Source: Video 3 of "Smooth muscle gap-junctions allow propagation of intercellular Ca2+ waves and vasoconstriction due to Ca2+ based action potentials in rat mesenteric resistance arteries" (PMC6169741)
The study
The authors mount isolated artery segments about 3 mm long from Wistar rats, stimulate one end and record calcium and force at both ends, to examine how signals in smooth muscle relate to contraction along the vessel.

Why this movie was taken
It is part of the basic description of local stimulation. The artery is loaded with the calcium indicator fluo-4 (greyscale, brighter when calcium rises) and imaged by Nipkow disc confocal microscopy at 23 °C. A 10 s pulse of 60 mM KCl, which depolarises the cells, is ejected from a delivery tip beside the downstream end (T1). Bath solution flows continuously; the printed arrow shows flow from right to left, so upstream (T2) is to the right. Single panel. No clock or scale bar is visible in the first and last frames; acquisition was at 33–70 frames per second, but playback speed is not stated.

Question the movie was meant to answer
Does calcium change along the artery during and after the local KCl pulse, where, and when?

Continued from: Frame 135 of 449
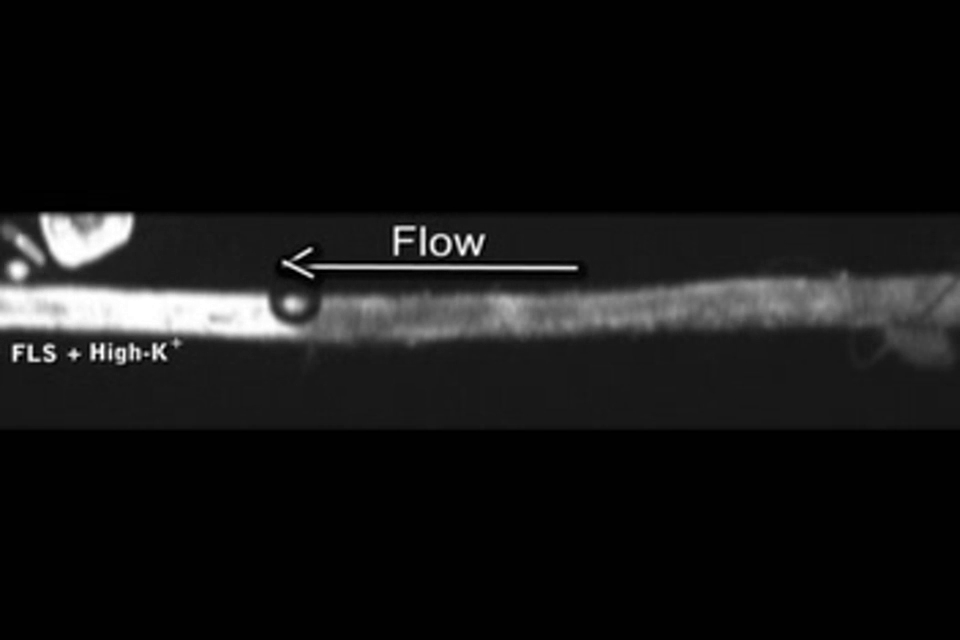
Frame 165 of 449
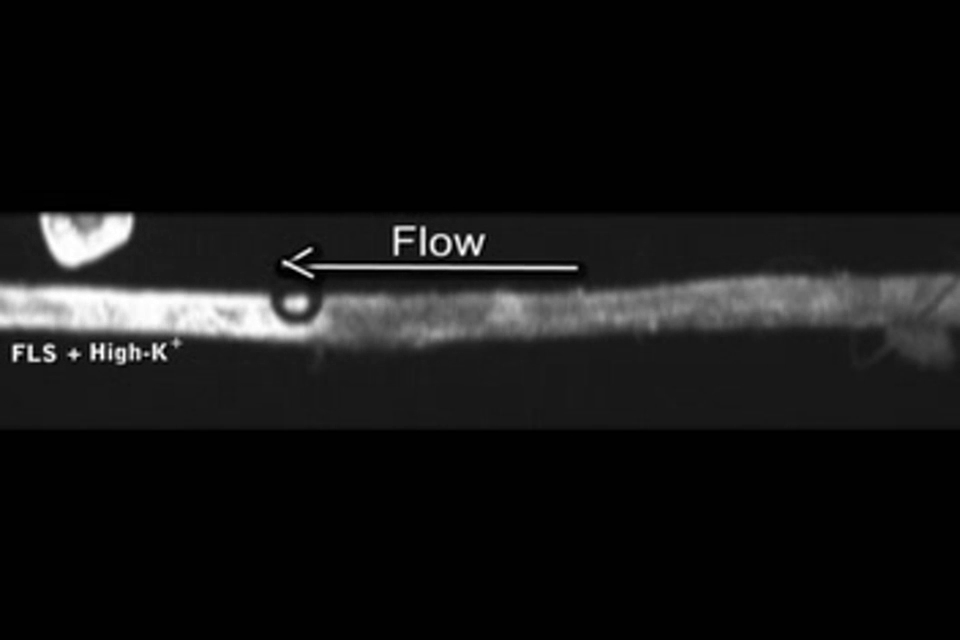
The muscle at T1 keeps its calcium high although the beads almost vanish from around the tip early in this interval. KCl ejection has probably weakened or stopped, but the label remains and beads came in bursts before, so this is not certain. If delivery has ended, K⁺ lingering in the wall could keep L-type channels open.

Fluo-4 begins to dim: less of the wall is saturated, and crosswise dark bands sharpen between bright ones. Some cells are probably starting to clear calcium, although wall shape changes could add to the pattern.

Contraction meanwhile grows. The wall around the front, with its attached fibre, slides about another fifth of a vessel width toward T2. The resting wall beyond it widens by about 10–15 per cent while T1 keeps its width. That wall shows no calcium rise, so its widening is probably passive, driven by the active segment pushing on it or squeezing luminal fluid upstream. The fluo-4 edge advances little more than the fibre, so this need not mean much new recruitment. Muscle further upstream stays at rest, with still no calcium wave toward T2.

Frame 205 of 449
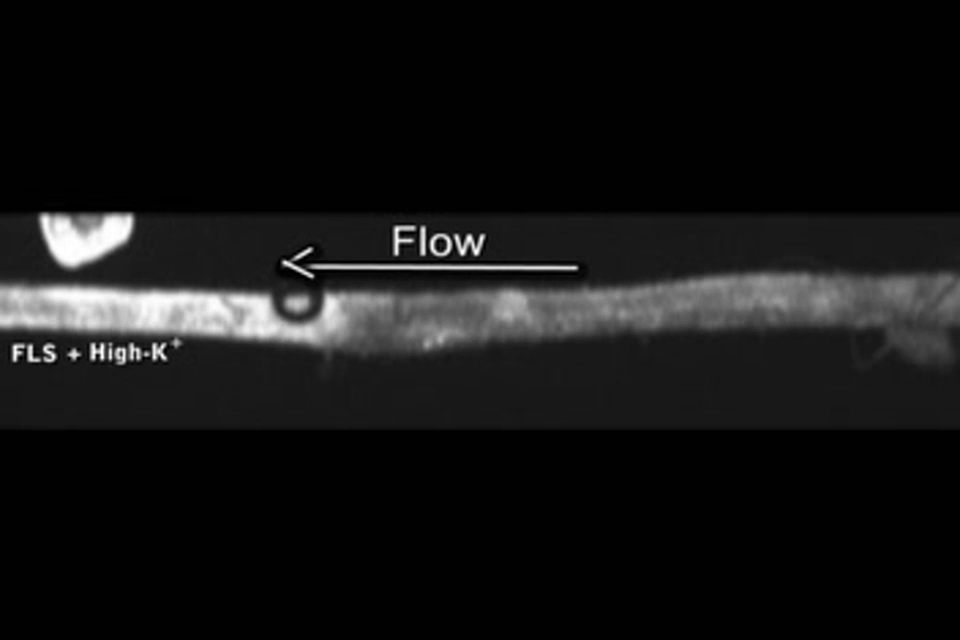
The muscle at T1 is starting to clear calcium while it goes on contracting. Fluo-4 dims slowly across much of the active wall, uncovering darker patches and crosswise bands where the display had been saturated. Only a few beads appear, curling away from the artery on the tip's upstream side, so effective delivery to the wall has probably fallen. As K⁺ washes out, cells would repolarise, L-type channels close, and pumps and exchangers remove calcium.

The active segment also pushes toward T2: its fibre and brighter landmarks in the resting wall slide upstream, by less the further they lie from the front, so the resting wall is being compressed lengthwise. That wall bulges to about a quarter wider than at rest just beyond the front, and the widening reaches well upstream, while T1 does not measurably narrow. Circumferential force may lengthen the active segment, and luminal fluid displaced from it may help distend its neighbour.

The fluo-4 edge clears the round body and softens, moving up to twice as far as the fibre. Wall just ahead of the fibre brightens even when followed as it slides, which suggests slight late recruitment by residual K⁺ or short-range coupling. Further upstream there is no travelling calcium wave.

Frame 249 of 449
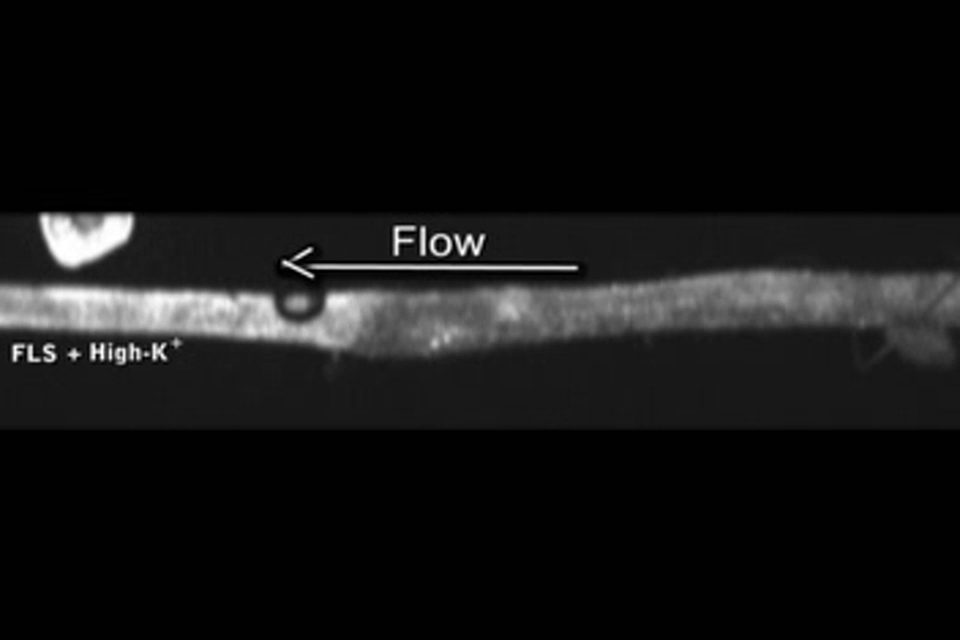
The muscle at T1 continues to clear calcium slowly while its edge facing T2 is still gaining brightness, so recovery and late activation overlap. Fluo-4 fades across much of the segment near the tip and downstream, leaving a greyer, less saturated wall. With only stray beads left, this fits K⁺ washing out, L-type channels closing and calcium being pumped away. The slow fall suggests residual K⁺ or slow clearance at 23 °C.

At the leading edge, the far half of the wall fills in and the front becomes rounder and sharper. It advances further than the attached fibre, so a few more cells have probably been recruited, by lingering K⁺ or short-range coupling.

The active segment still pushes toward T2. Landmarks within it slide further the further they lie from the tip, so it is lengthening, while movement beyond the front fades with distance, so the resting wall is compressed. Beyond the front that wall is now nearly 40 per cent wider than at rest. Lengthwise compression is only a few per cent, so luminal fluid displaced from the contracting segment, or a change in how the tube sits on its mount, probably adds to the widening. T1 shows no measurable narrowing. Muscle further upstream shows no calcium wave.

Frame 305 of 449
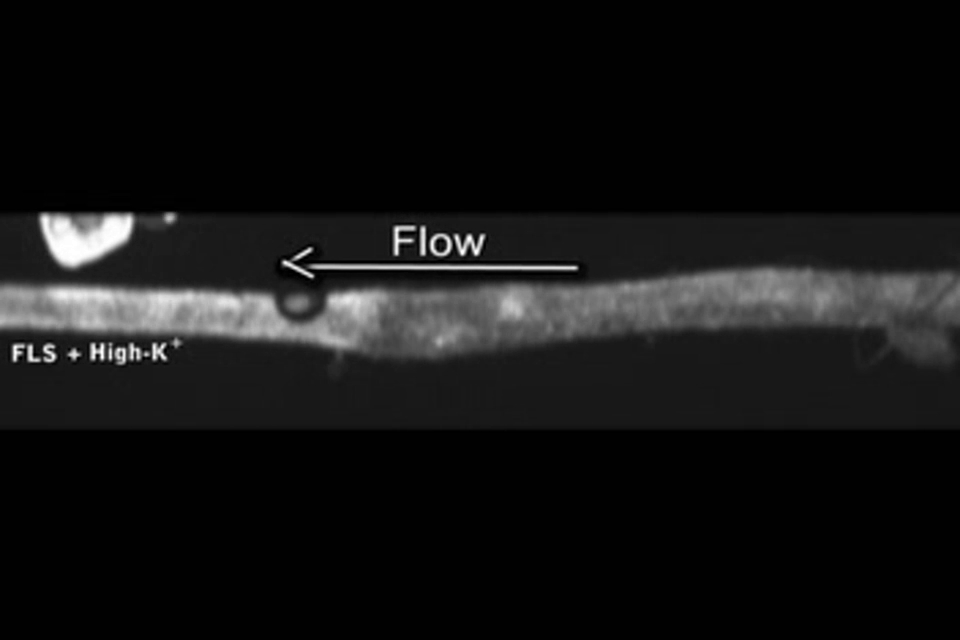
The muscle at T1 is now mainly recovering, with calcium falling but still above rest. Fluo-4 dims slowly at first and then faster late in the interval, and dark mid-wall patches and crosswise bands deepen. That graded fade fits L-type channels closing as K⁺ washes out, while calcium is pumped into stores or out of the cells. Occasional blurred beads curl past the tip's upstream side, so slight leakage could be slowing washout.

At the edge facing T2, the front advances early in the interval and then nearly stops, almost six vessel widths from the tip on its near side. It outpaces the attached fibre, so a little recruitment probably preceded the stall. Its far half then dims while the near side stays brighter, suggesting that cells around the circumference recover unevenly.

The fibre and the bright patch beyond the front creep only slightly toward T2, and the passive wall widens a little more, to about 40 per cent above rest, without T1 narrowing. The muscle has therefore not visibly relaxed, as expected if force outlasts falling calcium. Upstream muscle still shows no travelling calcium wave.

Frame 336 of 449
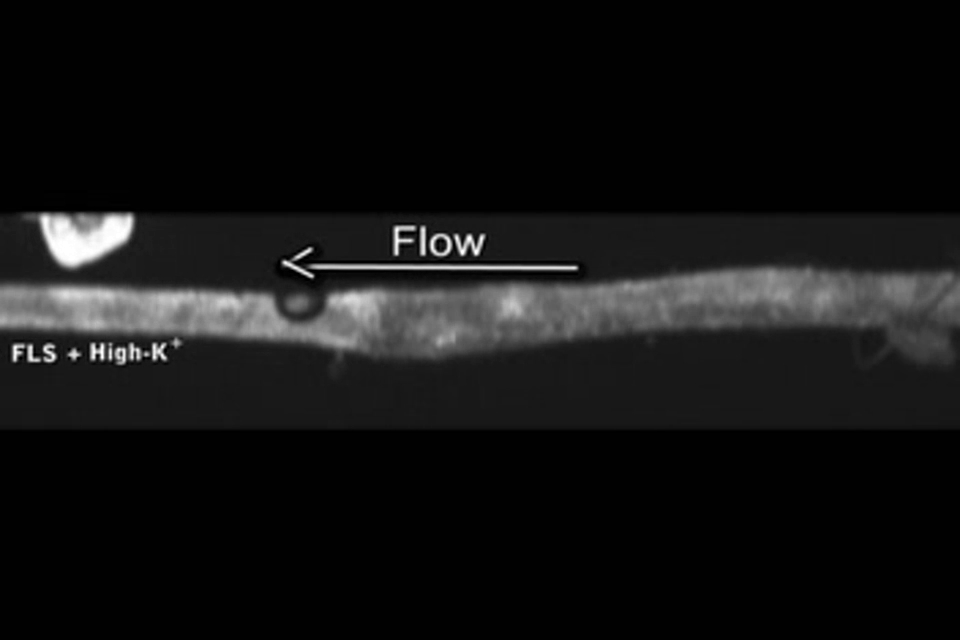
The muscle at T1 recovers faster now, yet without visibly relaxing. Fluo-4 falls more quickly than in the previous stretches, fairly evenly along the active wall, while the dark mid-wall patches near the tip hold their positions as their surroundings dim. This fits pumps and exchangers outpacing a declining L-type calcium entry, perhaps because K⁺ around the muscle has now dropped below the level that keeps the channels open. A few more beads pass beside the tip, but calcium does not rise after them, so any leak is too weak to reactivate the muscle visibly.

Recruitment has stopped: the front facing T2 stays in place and loses contrast rather than retreating toward the tip. Its near side remains relatively bright, so these late-activated cells are probably recovering later, although bath flow should clear K⁺ there early.

The fibre, bulge and bright patches beyond the front barely move. Contraction has probably levelled off, with force maintained or the wall slow to recoil. Upstream muscle still shows no calcium wave.

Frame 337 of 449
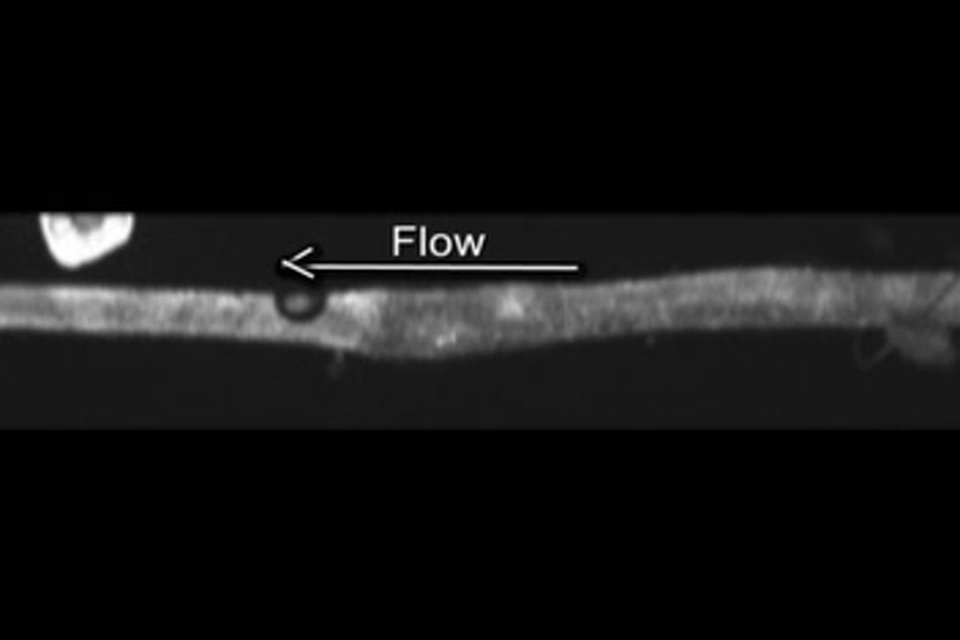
The artery itself does not visibly change in this single frame. The active muscle keeps its partly recovered fluo-4 level, the front facing T2 and its fibre stay put, and upstream muscle remains at rest. Slight differences in the dark mid-wall patches are no larger than image flicker.

The "FLS + High-K⁺" label has disappeared, probably marking the end of the 10 s pulse. My earlier inference that delivery ended when the beads thinned out is therefore less secure: beads may have run low while KCl continued at a weaker rate. If so, much of the calcium decline began during stimulation, perhaps through L-type channel inactivation and stronger calcium removal, with dye bleaching contributing, rather than through washout alone. In the study's bead-free recording, however, about three-quarters of the rise remains when its label goes, against less than a third here, so this label may outlast effective delivery.

If the label does span 10 s, playback is roughly 27 frames per second, and the first clear calcium rise came within about a second of its appearance; that timing is provisional. Muscle behaviour from here should better test recovery as K⁺ washes out.

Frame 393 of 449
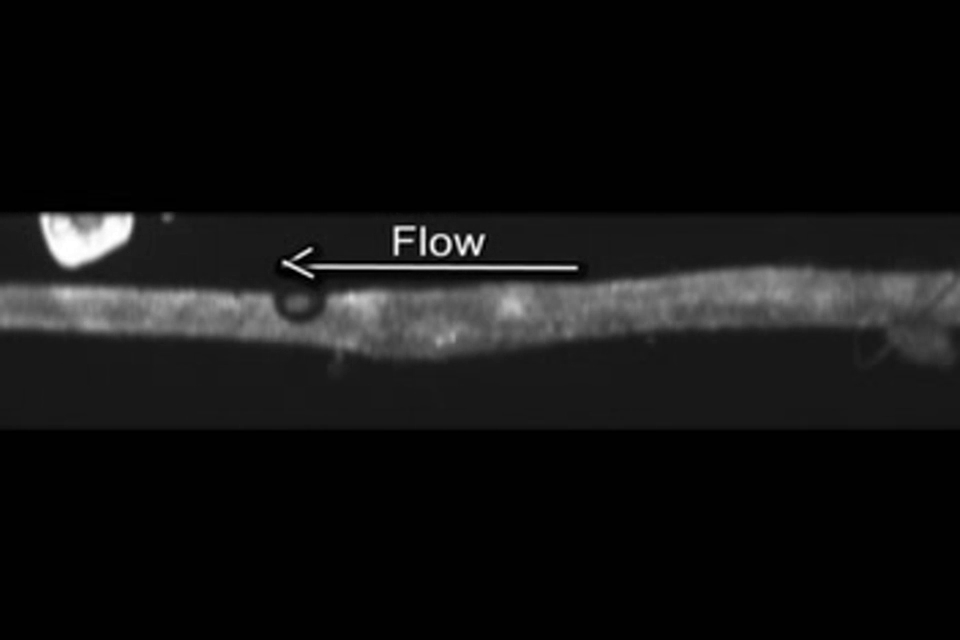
The muscle at T1 goes on clearing calcium and is approaching its resting pattern, but it still shows no visible relaxation. Fluo-4 fades smoothly along the whole active wall, and the edge facing T2 loses contrast where it stands, so these cells are recovering in place. The late-activated near side beside the round body dims too, yet stays among the brightest stretches.

The fall does not visibly steepen after the label disappears. Either K⁺ leaves the wall gradually, or effective delivery had already weakened before then; slow pumping at 23 °C could also set the pace. Resting muscle towards T2 keeps nearly the same brightness, which argues against dye bleaching as the main cause of the fade.

The fibre, bulge and bright patches beyond the front hold their displaced positions. Force may be outlasting calcium while myosin is slowly dephosphorylated, or the wall may simply not recoil. A bead reappears upstream of the tip without reviving calcium, and no wave travels towards T2.

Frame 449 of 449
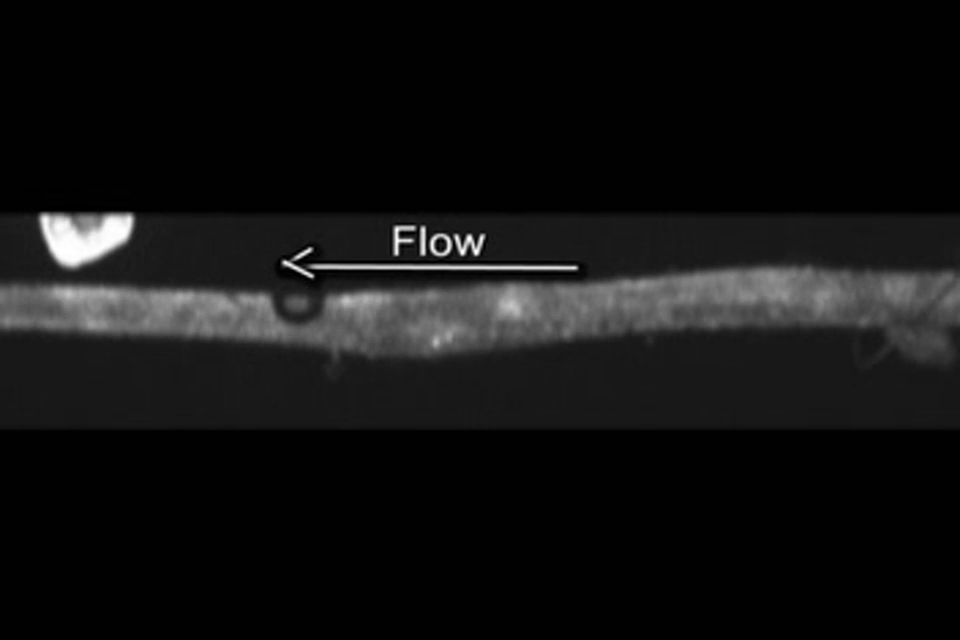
The muscle at T1 has cleared most of its calcium and now shows the first signs of relaxing. The fibre, the bright spot beside the round body and the patches in the bulge creep together back toward T1, while the round body stays put. This reverses the earlier push toward T2 and fits myosin light chain phosphatase reducing force as calcium falls, letting the compressed wall begin to recoil. The shift is small and the bulge remains, so relaxation is far from complete and trails the calcium fall.

Fluo-4 dims only slightly further, and the former front now barely stands out from resting wall, as expected when calcium removal nears completion.

The movie ends with the calcium response still confined to T1 and a limited upstream stretch. No calcium wave reached the visible muscle toward T2. Weaker electrical spread cannot be excluded, nor can direct K⁺ exposure be separated from short-range coupling at the front.

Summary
High external K⁺ depolarises arterial smooth muscle, opens L-type calcium channels and so drives myosin-based contraction. Here, fluo-4 stayed at a uniformly fading baseline, probably bleaching, until beads marked the jet's arrival at T1 by frame 70. Calcium rose clearly by frame 85, first as crosswise fingers on the tip-facing side. It then spread around the wall, downstream and just over three vessel widths upstream by frame 91. The front crept to a little over four widths by frame 134 and almost six by frame 305, partly by slight late recruitment and partly because the wall itself slid.

Contraction showed first as the fibre near the front sliding toward T2, from about frame 110, roughly 30 frames after calcium began to rise. Near the tip, calcium was falling by frame 205, and fastest around frames 310–340. Passive wall beyond the front widened from about frame 140 to nearly 40 per cent above rest, while the visible T1 wall never measurably narrowed. Fluo-4 was near its resting level by frame 449, when the wall had only begun to recoil.

If the label, present from about frame 66 to 336, spans the 10 s pulse, the first clear rise came within about a second and the whole movie lasts roughly 17 s. Beads thinned out halfway through the label, so this time scale is provisional.

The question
Yes: calcium changed, but locally. It rose at T1, slightly downstream and up to about six vessel widths upstream, and no wave travelled through the remaining visible wall toward T2. Frames 1 and 77 show baseline, 134 the bounded rise, 249 the fading rise with its advanced front, and 449 near-recovery. The study's bead-free recording (Movie 3) shows the same confined rise and no wave toward T2.

The movie answers where clearly, but when only partly, because playback speed is unstated and saturation hides the peak. It cannot separate direct K⁺ exposure from short-range coupling, exclude depolarisation too weak to raise fluo-4, or show any muscle outside the field. The beads identify this as Movie 2.

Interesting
First, passive wall widened as the fibre slid toward T2 (frames 134–305), without its own calcium rise. Landmarks show the active segment lengthening and its neighbour compressed, but only by a few per cent, so displaced luminal fluid or movement on the mount probably adds to the widening. Force at T2 could therefore change without local calcium. In Movie 3, T1 narrowed by about a tenth while adjacent wall widened similarly. I am confident of the movement, less of its cause. Track landmarks and luminal pressure while recording force at both ends, with and without a myosin inhibitor.

Second, the front outpaced the fibre while calcium near the tip was falling. Late K⁺ arrival or gap-junction coupling could recruit those cells. I am fairly sure recruitment occurred, since wall just ahead of the fibre brightened and recovered even when followed as it moved. Map K⁺ with a small-molecule tracer such as carboxyfluorescein, used this way in arterioles (PMC5215486), vary flow, and test gap-junction blockers while checking excitability.

Third, displacement persisted after most calcium had fallen, with recoil only after about frame 400. Slow myosin dephosphorylation, calcium sensitisation or passive mechanics could explain this. I am confident of the lag, unsure of its source. Record force with unsaturated ratiometric calcium, at 23 and 37 °C, with and without Rho-kinase inhibition.

